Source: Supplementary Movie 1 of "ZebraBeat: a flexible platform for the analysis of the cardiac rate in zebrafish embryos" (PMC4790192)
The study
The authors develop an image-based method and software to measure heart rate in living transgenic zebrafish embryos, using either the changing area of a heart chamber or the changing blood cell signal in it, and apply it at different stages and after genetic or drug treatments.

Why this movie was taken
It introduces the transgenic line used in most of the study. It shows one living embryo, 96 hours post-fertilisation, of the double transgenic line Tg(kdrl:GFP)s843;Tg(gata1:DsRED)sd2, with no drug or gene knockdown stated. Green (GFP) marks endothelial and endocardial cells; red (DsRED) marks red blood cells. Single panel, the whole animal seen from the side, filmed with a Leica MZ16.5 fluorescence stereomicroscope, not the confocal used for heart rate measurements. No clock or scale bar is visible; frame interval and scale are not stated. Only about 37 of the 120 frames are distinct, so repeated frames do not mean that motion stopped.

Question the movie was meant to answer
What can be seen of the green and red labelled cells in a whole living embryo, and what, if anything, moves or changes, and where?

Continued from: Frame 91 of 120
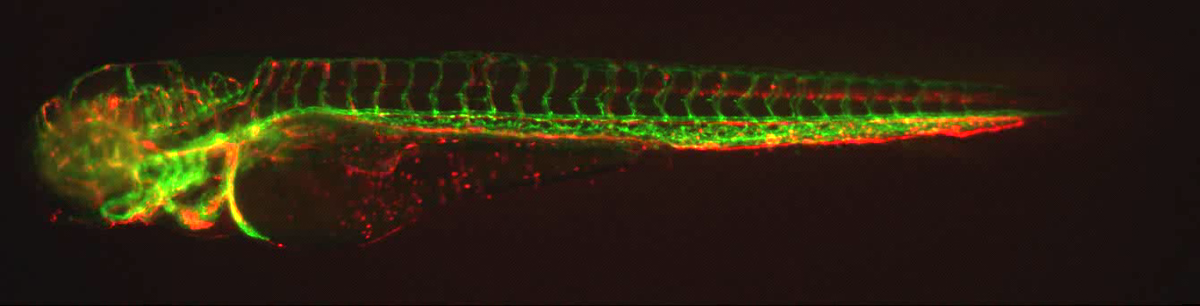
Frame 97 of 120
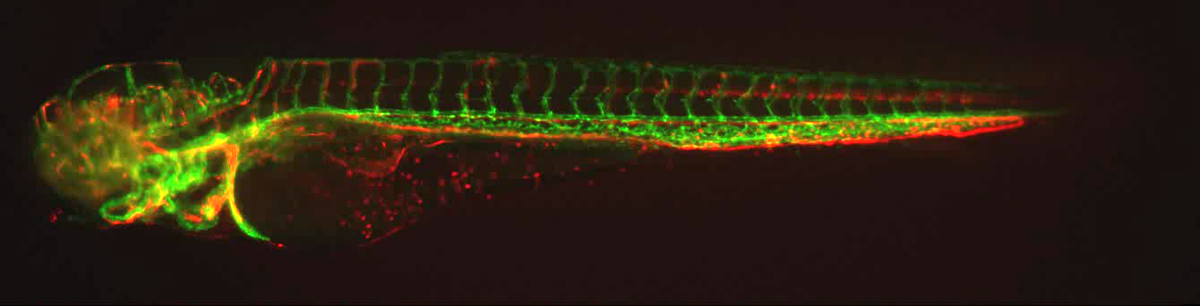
The heart has moved from a full ventricle to late ventricular ejection, with the atrium refilled. Dense red cells that extended along the ventricle's ventral wall have shrunk to a small strip on its inner side, as at frames 7, 37 and 67. Meanwhile the atrium's thin, patchy column has become a broad one, running from the still-full common cardinal vein to the probable atrioventricular canal. The trail through the outflow stalk has faded, as expected when the stroke is nearly spent. Little blood bridges the canal and the ventricular remnant, as expected if the canal is closed, though the valve is not resolved and a missed beat remains possible. The thick-looking GFP-positive rim belongs to a wide ventricle captured at another moment, with the canal spot again near the vein, so it is not the wall of the emptied chamber.

The red cell has left the anterior intersegmental vessel at its ventral end, completing a second passage from dorsal to ventral. At the head-trunk junction, compact red cell spots have given way to elongated streaks, but short trains of cells would look the same. Red cells again trace more of the probable subintestinal vessel's loop, and the endothelial layout is unchanged.

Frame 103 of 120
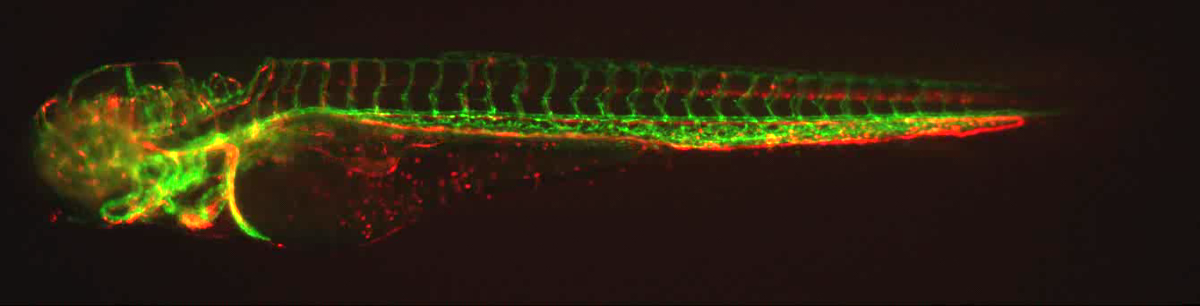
The heart has moved from late ventricular ejection into late ventricular filling, with atrial emptying well advanced but incomplete. Dense red cells now distend the ventral part of the ventricle, which held only a small inner strip before. The atrium's broad column has thinned at its venous end to a faint strand, leaving a compact pool beside the bright spot at the probable atrioventricular canal. This repeats frames 13, 43 and 73, making it more likely that the atrium squeezes blood from inflow toward canal. The contraction wave is not seen, and whole beats may be missing.

In the GFP signal the ventricle is small, the atrium wide and the canal spot far from the vein, the endocardial picture of ventricular contraction. It does not contradict the filled ventricle, because the blood was captured at another moment; within the endocardium the junction still moves with the size of the ventricle.

Red cells have left one short vessel near the head-trunk junction, and the probable subintestinal loop is patchier, while the common cardinal vein stays full and the endothelial layout is unchanged.

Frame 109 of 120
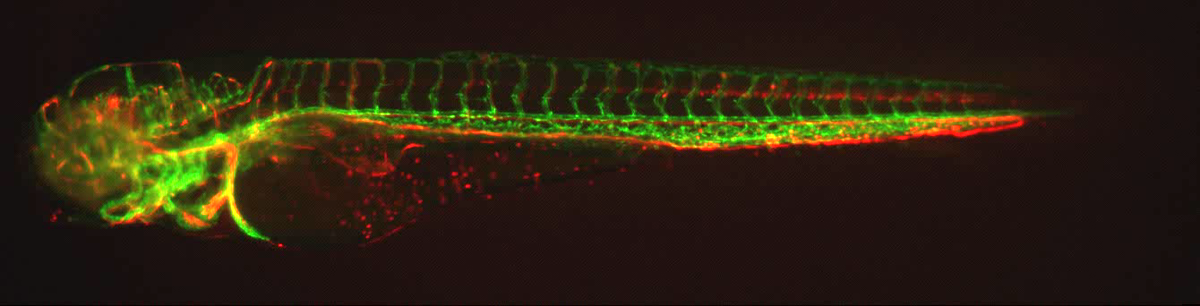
The ventricle is ejecting again, with the atrium refilling. A broad column of red cells joins the still-full common cardinal vein to the site of the probable atrioventricular canal, replacing the faint strand and small pool. The ventricle's packed blood has shrunk to a wedge, as at frames 19, 49 and 79, and a trail of red cells leads into smoothly streaked gill arch vessels. The same five blood states have now come round in the same order for a fourth time, which shows a steady rhythm sampled at regular intervals; because whole beats may pass between images, this still gives no rate. The GFP-positive ventricle has a diffuse outline, probably blurred by rapid wall movement at its own moment of capture, and the canal spot lies far from the vein.

Around the eye, several compact red cell spots have become elongated streaks, weakly supporting faster flow during ejection. In the anterior intersegmental vessels, red cells have entered some and left another, so the supply stays uneven. They also mark a new bend behind the probable subintestinal loop, while the endothelial layout is unchanged.

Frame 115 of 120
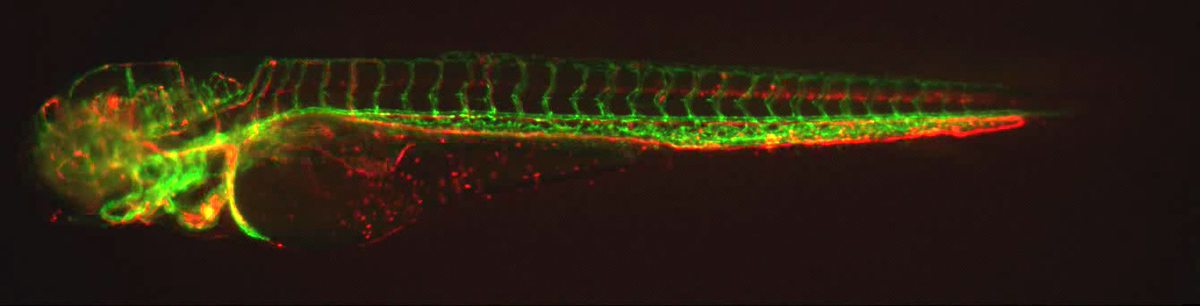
The ventricle is filling from a broad atrium, with blood in both chambers as at frames 25, 55 and 85. The ventricle's wedge has become a broader, uneven pool, and the atrial blood forms a wide mass that nearly meets it at the canal. This fits early filling, before atrial contraction has moved most of the blood across. The GFP-positive atrium looks narrow at its venous end and the ventricle wide, but that endocardial state belongs to another moment of the beat, so it does not show that this atrium has begun to empty. The strong combined signal at the canal is likewise blood laid over bright canal endocardium. Whole beats could still be missing between images.

The smooth streaks in the gill arch vessels have broken up into spots, and a streak beside the eye has given way to shorter spots, both consistent with slower arterial flow between ejections. Red cells have left the anterior yolk-surface streaks and lengthened the one behind the probable subintestinal loop. The endothelial layout is unchanged.

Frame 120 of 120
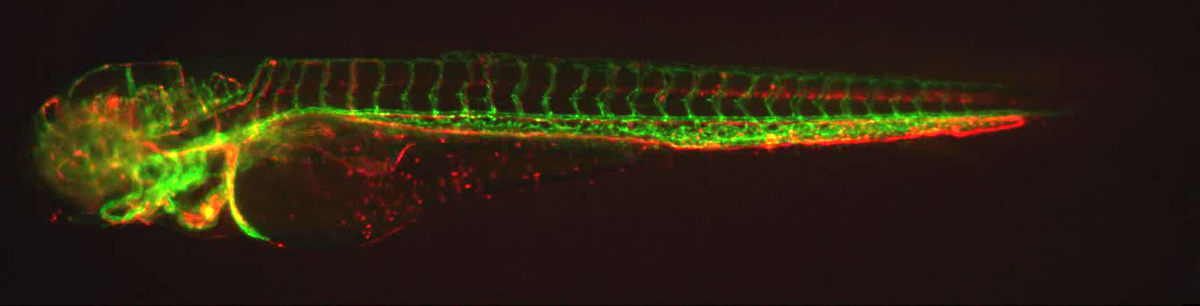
The embryo shows no new event by the end of the movie: the heart is still in the state seen at frame 115, and red cells in the head, trunk and yolk vessels hold exactly the same places. A beating heart and circulating cells would not all stop together, so this is almost certainly a repeated image and not a pause in the beat. The filling interpretation from frame 115 is therefore neither strengthened nor weakened.

Across the whole movie, the gata1:DsRED red cells supplied most of the change: the atrium and ventricle filled largely in opposition through the same five states, arterial blood alternated between streaks and spots, and single cells were followed down two intersegmental vessels toward the axial vein, while the common cardinal and tail veins stayed full. The kdrl:GFP endothelium kept its layout, and only the endocardium changed shape, with the canal moving toward and away from the vein as the ventricle widened and shrank. Both signals used to count heart rate are thus visible in this untreated animal, and the beat is regular, but the two markers were not captured together and the rate cannot be read here.

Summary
The two-chambered heart drives red cells round a closed endothelial circuit. Venous blood enters the atrium from the common cardinal vein, crosses the atrioventricular canal and leaves the ventricle toward the gill arches. The movie holds twenty distinct images, a new one every six frames, and the blood in the heart repeats the same five states in every five of them. Placed in one beat they are: ventricle full with a thin atrial column joined to the vein (frames 1, 31, 61, 91), ventricular wedge with refilling atrium (19, 49, 79, 109), near-empty ventricle with broad atrium (7, 37, 67, 97), blood in both chambers (25, 55, 85, 115), and full ventricle with the last atrial blood at the canal (13, 43, 73, 103). This fits a steady beat caught about two fifths of a cycle later each time, plus unknown whole beats. The arteries agree: gill arch and aortic blood is smoothest around the wedge state and most broken into spots while the ventricle fills. The endocardium follows a different cadence, close to every third image, so the two markers in one frame are not from the same instant. Within the GFP signal the canal sits nearer the vein when the ventricle is wide and moves away, by roughly a fifth of the ventricle's length, when it is small. The endothelial layout never changed. Frame 120 repeats frame 115. No clock exists, so times are frame numbers.

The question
The movie answers clearly what the two markers show, and largely what moves. kdrl:GFP outlines head, gill arch, intersegmental and axial vessels, the common cardinal vein and the endocardium. gata1:DsRED marks blood in the heart, arteries, veins and small vessels (frame 1). Red cells change place in the heart, head, intersegmental and yolk-surface vessels; the endocardium changes shape, while other vessels keep their layout. Frames 37 and 43 best show opposite chamber filling in both markers. Flow direction can be read in two intersegmental vessels, where a red cell travels from dorsal to ventral (mid-trunk, frames 19 to 67; anterior trunk, frames 67 to 97), as expected of intersegmental veins. Valve action, speed and heart rate are not shown, because changes arrive as jumps of unknown duration.

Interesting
1. Most DsRED-positive yolk spots stay put without clear GFP-positive walls (27 of 29 measured spots were detected in all twenty images). They could be lodged or leaked red cells, phagocytes containing them, skin cells, or autofluorescent cells. Their stillness is fairly certain, their identity is not. A red signal at the front of the dorsal yolk (frames 19 to 37) shifted and vanished, so it was moving blood. Confocal imaging with a macrophage reporter, and DsRED-negative siblings, would test the rest.

2. Two other groups of DsRED-positive spots also stay fixed. One is a row along the posterior trunk between the dorsal and axial vessels, which could be autofluorescent pigment, reporter expression outside blood or other tissue signal; confidence is low. The other lies in the GFP-positive meshwork between the tail artery and vein, the site of the caudal hematopoietic tissue, a larval blood-forming niche (PMC9977867). These could be resident erythroid cells, but lodged cells or autofluorescence are possible. DsRED-negative siblings and optical sections would separate these.

3. Blood texture in the gill arches and mid-trunk aorta follows the heart's blood state, smoother near ejection and more broken near filling, probably because pulsatile flow blurs fast cells. Streak shape in the intersegmental vessels shows no such dependence, so the pulse may be damped there, or too few cells pass to reveal it. High-speed imaging of the heart, aorta and one intersegmental vessel together would test this.

